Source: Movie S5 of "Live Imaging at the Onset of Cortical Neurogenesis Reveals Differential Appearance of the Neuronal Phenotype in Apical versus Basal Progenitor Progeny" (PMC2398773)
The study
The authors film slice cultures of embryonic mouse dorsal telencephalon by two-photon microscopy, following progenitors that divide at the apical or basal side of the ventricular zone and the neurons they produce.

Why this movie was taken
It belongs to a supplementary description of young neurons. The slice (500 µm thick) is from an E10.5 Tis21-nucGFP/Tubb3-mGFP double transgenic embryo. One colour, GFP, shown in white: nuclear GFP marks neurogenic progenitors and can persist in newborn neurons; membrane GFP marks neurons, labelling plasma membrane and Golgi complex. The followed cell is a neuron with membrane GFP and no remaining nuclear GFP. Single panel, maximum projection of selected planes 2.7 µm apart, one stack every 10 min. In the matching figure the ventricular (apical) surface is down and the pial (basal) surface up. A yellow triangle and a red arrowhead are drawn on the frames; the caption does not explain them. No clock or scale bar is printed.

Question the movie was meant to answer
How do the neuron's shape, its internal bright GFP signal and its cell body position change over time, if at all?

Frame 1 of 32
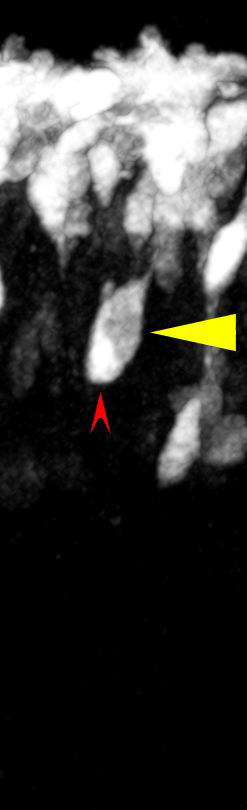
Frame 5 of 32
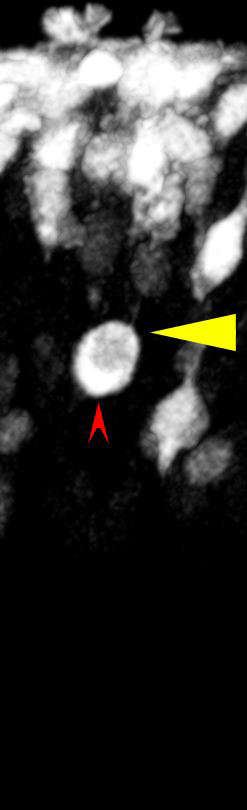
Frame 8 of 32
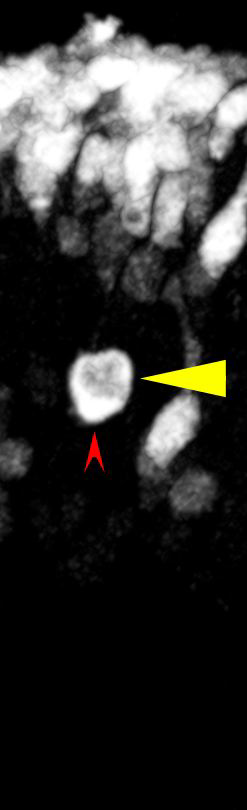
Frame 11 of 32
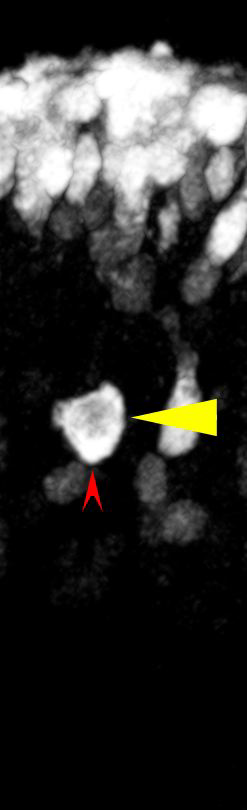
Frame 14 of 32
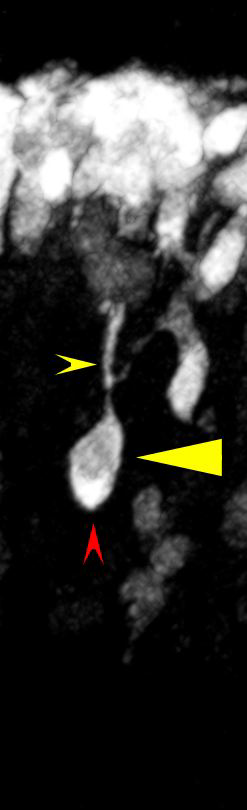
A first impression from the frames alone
New pia-directed process grows out opposite the probable Golgi and persists about 100 min before the pool turns toward it. Seen: the pool forms an apical cap while a basal horn (frames 11-12) becomes a swelling (13), then a long process (14-17), and the cap stays apical until frame 23. Established: Golgi and centrosome position has been linked to where a neurite or leading process forms, and this link is debated. Here the pool did not mark the outgrowth site, and it was reoriented after the process existed. Inference: the process, or contact of its tip with the preplate, may instruct the organelle axis rather than the reverse. An apical Golgi could also be inherited from a progenitor-like arrangement.

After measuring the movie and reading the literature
Young neuron's process grows opposite its Golgi
In one filmed newborn neuron of the embryonic mouse cortex, a process grew towards the brain surface from the side opposite the bright Golgi area, and that area swung round to face the process only about 100 minutes later, shortly before the cell body's fast move.

No test of cause could be run: no centrosome label, no severed process, one cell. What follows is about 1 of 1 followed neurons.

A neuron leaving the ventricular zone builds a pia-directed process and places its Golgi in front of its nucleus. Does the Golgi mark where the process will grow? In this cell the visible pool did not.

The bright pool, Golgi by giantin overlap in fixed E11.5 tissue, lies at the ventricular end in frames 1-23: 0.72-0.84 in frames 1-22 and 0.72 at 23. On the opposite, pial side, bumps appear at frames 10-12, a necked swelling at 13 and a long process from 14. The pool moves at 24-25 and is pial afterwards, 100-110 min after outgrowth. Clipping falls to 0-7% of the soma in frames 14-22 while the pool stays put. I confirm the observation.

Several measurements narrow the reading. A thin pial thread is present in frames 1-5 and lost in 7-9, so the process may be a regrowth at a site already set. A small bright rim at the pial shoulder in frames 10-13 leaves room for a dim second pool. The soma went deeper from the pial edge, 280 to 414 px, before the flip, so the pool may have faced the direction of movement, though a neighbouring nucleus shared some of that shift. Soma depth begins to fall at frame 24, together with the flip; only the fast phase, from frame 27, clearly follows it.

The interpretation is partly supported: outgrowth came before reorientation. That the process or its tip contact instructs the Golgi is untested. Inheritance of the starting position is inferred from radial glia, whose Golgi is confined to the apical process.

None of 4 other movies gives a clear repeat, mostly because they cannot show it. A cell in S6 grows ventricular processes beside its bright region, so no general rule follows.

The source paper plots this sequence for the same cell. Figure S4A times the process at 130-140 min, the Golgi at 230-280 min and the soma at 250-370 min. Its heading says 'concomitant', so the delay is shown rather than argued. Text S1 was not available.

The nearest outside result is in zebrafish retinal ganglion cells: the centrosome stays apical in 20 of 20 cells while the axon grows basally. Pial reorientation before migration is reviewed for cortical neurons.

Verdict: real, already in the source figure, of a known kind. Only the fading thread before regrowth is undescribed in the parts I read, and it rests on one cell.

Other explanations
These overlap, so probabilities do not sum to 1.
1. Process or preplate contact causes the flip. For: order in time; the process reaches the preplate cells by about frames 14-16. Against: ~100 min lag, no perturbation, one cell. 0.12.
2. Re-extension of a retained pial process, so the site was set before filming. For: thin thread in frames 1-5. Against: undetected in 7-9; the early bumps at 10-12 occur at several places. 0.45.
3. The pool simply faces the direction of soma movement, ventricular first and pial later; the paper notes neurons that change direction, with the Golgi placed towards the future direction beforehand. For: soma depth 280 to 414 px before the flip. Against: at least part is shared with a neighbouring nucleus, and the pool stays ventricular in frames 18-23 when depth is nearly flat at 403-414. 0.3.
4. The pool marks a future axon or trailing process, as in the multipolar-stage model. For: ventricular spike at frame 4. Against: no sustained process from that pole before the flip. 0.15.
5. A dim second Golgi or the centrosome sits at the outgrowth site. For: bright rim in frames 10-13. Against: no bright body. 0.1.
6. Projection, focus, overlap or saturation artefact. Against: same side for 23 frames as clipping falls away, then a continuous flip. 0.04.

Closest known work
Nearest outside the source: PMC1636330 Zolessi 2006 (opened, passages). Zebrafish retinal ganglion cells in vivo: the centrosome stays with the retracting apical process (20 of 20 cells) while the axon grows basally, and does not predict the site of axon emergence. Same: outgrowth opposite an apical organelle. Differs: fish retina, axon, centrosome not Golgi, no later flip.
PMC2398773 (source, passages and figures): same cell and timing.
PMC3087191 (opened, passages): laminin contact orients axon emergence in the fish retina; perturbation-based.
PMC4231986 (opened, passages): review; multipolar cortical neurons turn Golgi and centrosome to the pia after axon initiation; later stage.
PMC5472699 (opened, passages): review; Golgi and centrosome instruct the axon, then orient migration; cites Zolessi as a counter-example.
PMC3466444 (opened, passages): Reelin and Golgi deployment into the pial neurite; states that Golgi position anticipates process extension, the opposite of this cell.
PMC4754753 (opened, passages): Golgi in the apical process of radial glia, pericentrosomal after delamination.
PMC6634663 and PMC3033572 were tried but are not open.
Left as new: only the faint early thread that fades before the process grows, in 1 cell.

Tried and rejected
Segmentation seeded from the drawn triangle lost the cell in several frames; replaced by a tracked outline and hand-set boxes. The thread-intensity band above the soma also contains neighbouring cells in frames 1-6 and is only useful as a low reading in 7-9. An attempt to find the lower edge of the preplate failed in many frames (depth 0) and is not used. The pial edge is unreliable in frame 3. No clear repeat found in S1, S2, S4, S6. The literature searches returned no mammalian paper stating outgrowth opposite the Golgi; the search covers open titles and abstracts only.

